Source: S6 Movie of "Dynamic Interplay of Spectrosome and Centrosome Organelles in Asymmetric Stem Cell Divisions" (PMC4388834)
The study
The authors use live imaging and organelle tracking in Drosophila testes to ask how the centrosomes and the spectrosome (a spherical cytoskeletal organelle) behave in male germline stem cells (GSCs), which sit around the hub cells of the niche, in wild type and when either organelle is removed by mutation.

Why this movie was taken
It is the wild-type example in which both organelles are labelled in the same GSC. Sas6-mCherry (red) marks centrosomes; Short Adducin-GFP (green) marks the spectrosome. Single panel. Drawn marks: magenta asterisk, hub cells; yellow dashed line, outline of the GSC (or gonialblast, the differentiating daughter); orange arrowhead, apical centrosome (apical means the hub side); blue arrowhead, basal centrosome; red arrowhead, spectrosome. Z-stacks were overlaid for analysis. A clock in minutes is printed in at least some frames and reads 40 min in the last one; the interval for this movie is not stated (1 to 2 or 8 min in the methods). No scale bar is given.

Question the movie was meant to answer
Where are the two centrosomes and the spectrosome relative to the hub and to each other in a wild-type GSC, and do their positions change over time?

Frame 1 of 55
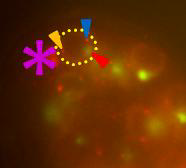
The hub, a small cluster of somatic cells at the testis tip, holds germline stem cells (GSCs) around it and keeps them stem-like through short-range signals and adhesion. A GSC normally divides perpendicular to the hub, so one daughter stays attached and the other is displaced and becomes a gonialblast. Earlier work showed how this is set up: the centrosomes separate early in interphase, the mother usually staying near the hub junction on astral microtubules while the daughter moves to the far side, so the future spindle axis is fixed well before mitosis. The spectrosome, a ball of membrane skeleton including adducin and spectrin, anchors a spindle pole in female GSCs, but its role in males is less clear. Tracking both organelles in one cell tests whether they hold fixed positions.

The outlined GSC, abutting the hub, already appears polarised. Its annotated apical centrosome lies at the hub interface, where Sas6 is barely resolved, and a faint Sas6 spot marks the basal centrosome on the far side. The Adducin-labelled spectrosome is also basal, close to that centrosome. Such wide separation suggests the cell is past centrosome duplication, probably in G2, though no cell-cycle marker confirms this. Brighter Adducin bodies farther from the hub are probably spectrosomes or fusomes of other germ cells.

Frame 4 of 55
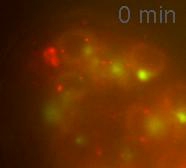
The GSC has its two centrosomes at opposite sides, and no movement is detectable here. The clock reads 0 min and the Adducin bodies farther out are unchanged, so this is probably the same time point with the drawn marks removed. The apical centrosome, barely resolved before, is now a distinct Sas6 point just inside the GSC beside the hub. The basal centrosome is a second point on the far side, with the Adducin-labelled spectrosome close to it but not overlapping. That gap suggests the spectrosome is a neighbour of the basal centrosome, not attached to it, though overlaid z-planes hide any depth difference.

The dim region between the centrosomes is probably the nucleus, which would fit interphase, when the future spindle axis is already laid out. The large, bright Sas6-mCherry patches beside the apical centrosome lie in the hub, and may be clustered hub-cell centrosomes or accumulated reporter; they should not be counted as GSC centrosomes.

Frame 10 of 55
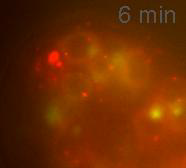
The GSC holds its polarised layout over these six minutes: the apical centrosome stays beside the hub, and the basal centrosome and spectrosome stay together, with a small gap, on the far side. The apical Sas6 point shifts slightly, but the hub patches shift with it, so the testis tip is probably drifting as a whole. Such stability fits a centrosome anchored by astral microtubules at the hub contact, although the anchor is not visible here. The basal Sas6 spot fades and returns, and the spectrosome blurs by 6 min; both probably reflect depth changes, not disassembly.

By contrast, a Sas6 spot in what is probably a neighbouring germ cell moves away from the hub, around the edge of a dim rounded area that is probably its nucleus. It travels much farther than the tissue drift, so it may be a centrosome migrating along the nuclear surface during separation, or a cell rotating. Its partner cannot be assigned confidently.

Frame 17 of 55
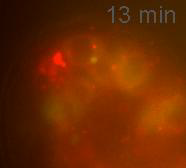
The GSC keeps one centrosome beside the hub and the other with the spectrosome on the far side, but this basal pair is not rigidly fixed. From about 9 to 13 min the spectrosome slides sideways along the basal side, and the Sas6-marked basal centrosome shifts the same way, both farther than the hub's drift. The gap between them fluctuates but they neither merge nor part, suggesting loose coupling or shared carriage.

The apical centrosome moves slightly in the opposite sense up to 12 min, so the cell or its nucleus-centrosome assembly may be rotating a little; separate sliding along the cortex is also possible. It stays at the hub side until it becomes too faint to place at 13 min, probably by leaving focus, since the farther Adducin bodies also blur out abruptly between 9 and 11 min.

The neighbouring germ cell's Sas6 spot is lost after 6 min, so its suggested migration remains untested.

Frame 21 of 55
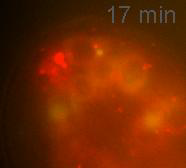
The spectrosome closes on the basal centrosome over these four minutes, roughly halving the gap between them. The Adducin-labelled body does most of the travelling, moving along the basal side and farther from the hub, while the Sas6 point and hub barely shift. Most of the approach comes in the first minute and the last, with little change between. Shared carriage, suggested earlier, cannot explain this alone: the spectrosome must move somewhat independently, perhaps pulled along microtubules or carried by the cortex. They still do not merge, and the projected gap could hide a depth difference.

A faint Sas6 point beside the hub patches at 16 to 17 min is probably the apical centrosome coming back into focus. With the basal centrosome at the far edge of the dim, probably nuclear, region, the GSC seems to keep its hub-oriented axis while the spectrosome drifts. Elsewhere, neighbouring germ cells' Sas6 spots sharpen and fade, mainly through focus.

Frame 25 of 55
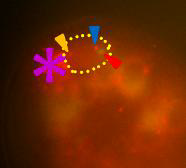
The GSC probably enters mitosis here. At 18 min a round dim area between its centrosomes still excludes both reporters, as an intact nucleus would; the contrast weakens at 19 min and is gone by 20 min, so Sas6 and Adducin haze now fills that space. A neighbouring germ cell's dim nuclear area persists in the same frames and the hub hardly moves, so defocus is a poor explanation. Nuclear envelope breakdown is the likeliest cause, though no envelope or chromatin marker shows it.

The spectrosome and basal centrosome, which had just drawn together, hold their short gap while the spectrosome turns a little around the Sas6 point, mostly between 18 and 19 min. That fits a loose association better than a rigid link, perhaps through microtubules of the maturing pole. The drawn marks place the apical centrosome at the hub junction, close to the faint Sas6 point seen at 17 to 18 min, although none is resolved by 20 min.

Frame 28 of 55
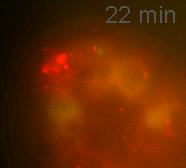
The GSC is probably in early mitosis: the dim nuclear area lost by 20 min has not come back at 22 min, and both reporters still spread evenly between the poles, while a neighbouring germ cell keeps its dim nucleus. A momentary focus change is therefore less likely, and a spindle may be assembling where the nucleus was, although neither microtubules nor chromosomes are labelled.

The two poles' surroundings look steady. The basal centrosome and the Adducin-labelled spectrosome stay side by side on the far side of the cell across the same short gap, about half of that before 14 min, so the closer pairing reached just before the nucleus was lost has persisted. A very faint point just outside the bright hub patches may be the apical centrosome, but the hub signal makes it uncertain. The basal Sas6 spot sharpens while the spectrosome stays dim and diffuse, which may be a focus difference; centrosome maturation would not necessarily add Sas6, a centriole protein.

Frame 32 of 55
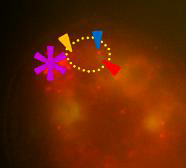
The spectrosome swings around the basal centrosome while keeping a nearly constant gap, in a GSC whose nuclear exclusion is still absent and which is therefore probably in mitosis. At 22 min the Adducin-labelled body lies farther from the hub than the Sas6 point; by 25 min the two are lined up along the basal side, about equally far from the hub. The change comes mostly in two steps, 22 to 23 and 24 to 25 min. The constant gap with a changing angle suggests a loose tether near the pole, perhaps through astral microtubules or a shared cortical patch.

The basal centrosome also shifts toward the testis interior, well beyond the hub's drift. A Sas6 point in a nearby cell seems to shift similarly, so local tissue movement may contribute, but simple translation cannot produce the swing. Rocking of an unseen spindle, or rotation or tilt of the whole GSC, could. The marks, probably added to the 25 min image, keep the apical centrosome at the hub junction, but no distinct point confirms it.

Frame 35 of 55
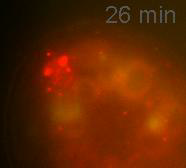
The GSC keeps its spectrosome beside the basal centrosome over this minute, with no new swing. The faint Adducin-labelled body lies next to the Sas6 point, mostly along the basal side and only slightly farther from the hub. They are very close but still separate, so the reorientation completed by 25 min has lasted, at least briefly. The centrosome's small shift is about the size of the drift seen in Sas6 points of other germ cells, so the tissue is probably carrying the pair rather than the GSC moving it.

With the marks gone, the hub shows its Sas6 patches and several compact points at its edge. None matches the marked apical centrosome, and the sharp point beside the largest patch lies too far along the hub to be assigned to this GSC. The apical position is therefore unconfirmed, not lost: the centrosome may be out of focus or masked by hub signal.

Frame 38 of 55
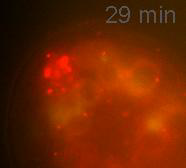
The GSC keeps its spectrosome close to the basal centrosome, and over the last minute the two move together. From 26 to 28 min they hold their place on the far side of the cell, both dimming by 28 min. At 29 min the Sas6 point returns sharply a little farther from the hub, with the Adducin-labelled body beside it across about the same gap. The hub does not shift that way, so the basal side may have moved outward, or the cell may have tilted. Shared carriage explains this step, whereas the earlier swings needed some independent movement; a loose tether would allow both.

Several Sas6 points sharpen or appear at 29 min in separate germ cells and along the hub edge. Such a simultaneous change is probably a focus shift, not new centrosomes. No clear point beside the hub can be assigned to this GSC's apical centrosome, so its position remains untested here.

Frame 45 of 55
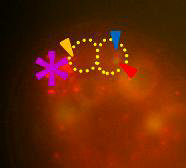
The GSC is dividing perpendicular to the hub, and the spectrosome is going with the basal centrosome into the outer daughter. By 31 min the Sas6 point and the Adducin-labelled spectrosome have moved together away from the hub by about a quarter of the cell's length, with only a small further shift by 32 min. The hub barely moves, so the cell has lengthened, probably by anaphase spindle elongation pushing the poles apart.

The authors' outline changes from one cell to two joined cells: a GSC at the hub and a presumptive gonialblast. The furrow itself is unlabelled, and complete separation is not shown. The marked apical centrosome stays at the hub, still unresolved, giving each daughter one centrosome.

This outward run starts about ten minutes after the dim nuclear area vanished at 19 to 20 min, the order expected if the envelope broke down, a spindle formed and anaphase followed; the step at 29 min may have been its beginning. The spectrosome stays close to the moving pole throughout, so whatever links them withstands this displacement.

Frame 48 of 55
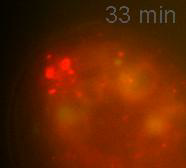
The outer daughter, the presumptive gonialblast, keeps both the basal centrosome and the spectrosome as division proceeds, but the two draw apart. Over this minute the Sas6 point moves obliquely, partly farther from the hub and partly sideways along the daughter's outer side, while the Adducin-labelled spectrosome and the hub barely shift. The outward part is much smaller than the steps at 29 to 31 min, which fits a spindle that has finished most of its elongation, though tilt or local drift could contribute.

The gap between them widens by half or more, and the spectrosome now lies a little nearer the hub than its partner. This again suggests a loose association rather than a fixed attachment to the spindle pole. The spectrosome stays compact, and no Adducin signal is resolved where the daughters were outlined as meeting, so the frames do not show it stretching or being shared between them.

No distinct point appears where the apical centrosome was marked. Its retention by the GSC still rests on the authors' annotation, and separation of the daughters remains unconfirmed.

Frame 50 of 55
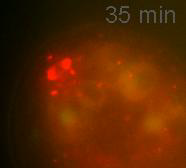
The presumptive gonialblast's basal centrosome stops moving outward and swings sideways, which suggests that pole-to-pole elongation is over. The Sas6 point travels back along the cell's outer side, mostly from 33 to 34 min with a smaller shift by 35 min, while its distance from the hub changes very little. The hub moves far less, and a nearby germ cell's Sas6 point stays nearly still during the larger step, so tissue drift alone is a poor explanation.

The spectrosome dims at 34 min to a faint Adducin trace that has shifted the same way and still lies beside the centrosome. A joint shift fits the new daughter turning or relaxing as its spindle loosens better than the centrosome moving alone, but the trace is weak. At 35 min the spectrosome cannot be resolved. Defocus is likelier than disassembly, since loss of a compact membrane-skeleton body within a minute would be abrupt. The GSC's apical centrosome remains unresolved.

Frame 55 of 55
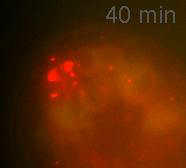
The two daughters are probably rebuilding their nuclei. From 36 min a faint dim area that excludes both reporters develops inside each of the outlines drawn at 32 min, one in the GSC beside the hub and one in the presumptive gonialblast; both are clearest at 37 to 39 min. The contrast is weak, and no chromatin or envelope marker confirms it.

The outer Sas6 point that best continues the gonialblast centrosome's track shifts back toward the hub, well beyond the hub's drift, mostly between 35 and 36 min and more slowly after, fading near 39 min and returning at 40. It ends beside the gonialblast's dim area, so it may be settling on the new nucleus as the spindle disassembles, or riding a daughter that is rounding up. Its identity is tentative without marks.

The spectrosome stays unresolved, probably through defocus, so its final place is unknown. A compact Sas6 point at the hub edge by 39 to 40 min could be the GSC's retained apical centrosome, or belong to a hub cell or another GSC. Complete daughter separation is never shown; earlier work finds GSC and gonialblast still connected during the next S phase (PMC4391501).

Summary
Hub cells keep adjacent germline stem cells (GSCs) stem-like, and GSCs normally orient division so that one daughter leaves the niche. Here one GSC begins with its apical centrosome beside the hub and its basal centrosome on the far side, next to the spectrosome, with an intact nucleus between them. The spectrosome slides sideways at 9–13 min and closes on the basal centrosome by 17 min, roughly halving the gap. At 19–20 min the dim nuclear area disappears, probably because the nuclear envelope breaks down at mitotic entry. The spectrosome then swings around the centrosome at 22–25 min without a resolved merger. At 29–31 min both move away from the hub, probably during anaphase elongation, and by 32 min the authors outline two joined cells. The outer one, the presumptive gonialblast, contains the basal centrosome and spectrosome. Faint dim areas return in both daughters by 36–39 min, probably re-forming nuclei. Spindle, chromosomes and furrow are unlabelled. The spectrosome is unresolved from 35 min, probably through defocus. Completed separation is not shown.

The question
The movie answers partly. The apical centrosome lies at the hub interface and the basal centrosome at the opposite side, with the spectrosome beside the latter (frames 1, 4, 10 and 17). The overall polarity is stable, but the spectrosome's distance and angle to the basal centrosome change, with the distance falling before the nucleus is lost (frames 17, 21, 25 and 32). Both then move outward into the presumptive gonialblast (frames 38, 45 and 48). The basal positions are well supported until about 33 min. The apical centrosome is distinct only early and faint at 16–18 min; later it rests mainly on the authors' marks (frames 25, 32 and 45). One cell in overlaid z-planes cannot establish depth or how typical this is.

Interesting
1. The spectrosome draws close to the basal centrosome in the minutes before the nuclear area is lost, then keeps a short gap while its angle swings. Mitotic microtubule growth could tether it, or cortex or spindle rocking could carry it. Because the authors report that a spectrosome in a DSas4-mutant GSC moves to the basal side before mitosis (S1 Movie), centrosomes may not be required for its journey. Confidence is moderate for the relative motion, low for the cause. Test with 3D imaging of tubulin, histone and membrane markers, and microtubule depolymerisation.

2. The presumptive gonialblast contains the spectrosome at 31–33 min, with no Adducin resolved at the daughters' boundary. The GSC may rebuild its own or receive material later; the S1 Movie legend mentions later joining of the spectrosome to the ring canal and transfer between gonialblast and GSC. Confidence is moderate for its position, low for exclusive inheritance, since weak or out-of-focus Adducin could be missed. Test by photoconverting tagged Adducin before mitosis and following both daughters through abscission.

3. Loss of reporter exclusion at 19–20 min precedes the outward run by about ten minutes and the two-cell outline by about twelve. In the authors' S2 control GSC, the compact dark nucleus spreads out some 12–14 min before two daughters appear, so this may be a usable unlabelled clock for mitosis. Confidence is moderate, because a neighbouring nucleus stays dim, but no marker confirms envelope breakdown. Test with lamin and histone reporters beside Adducin-GFP.

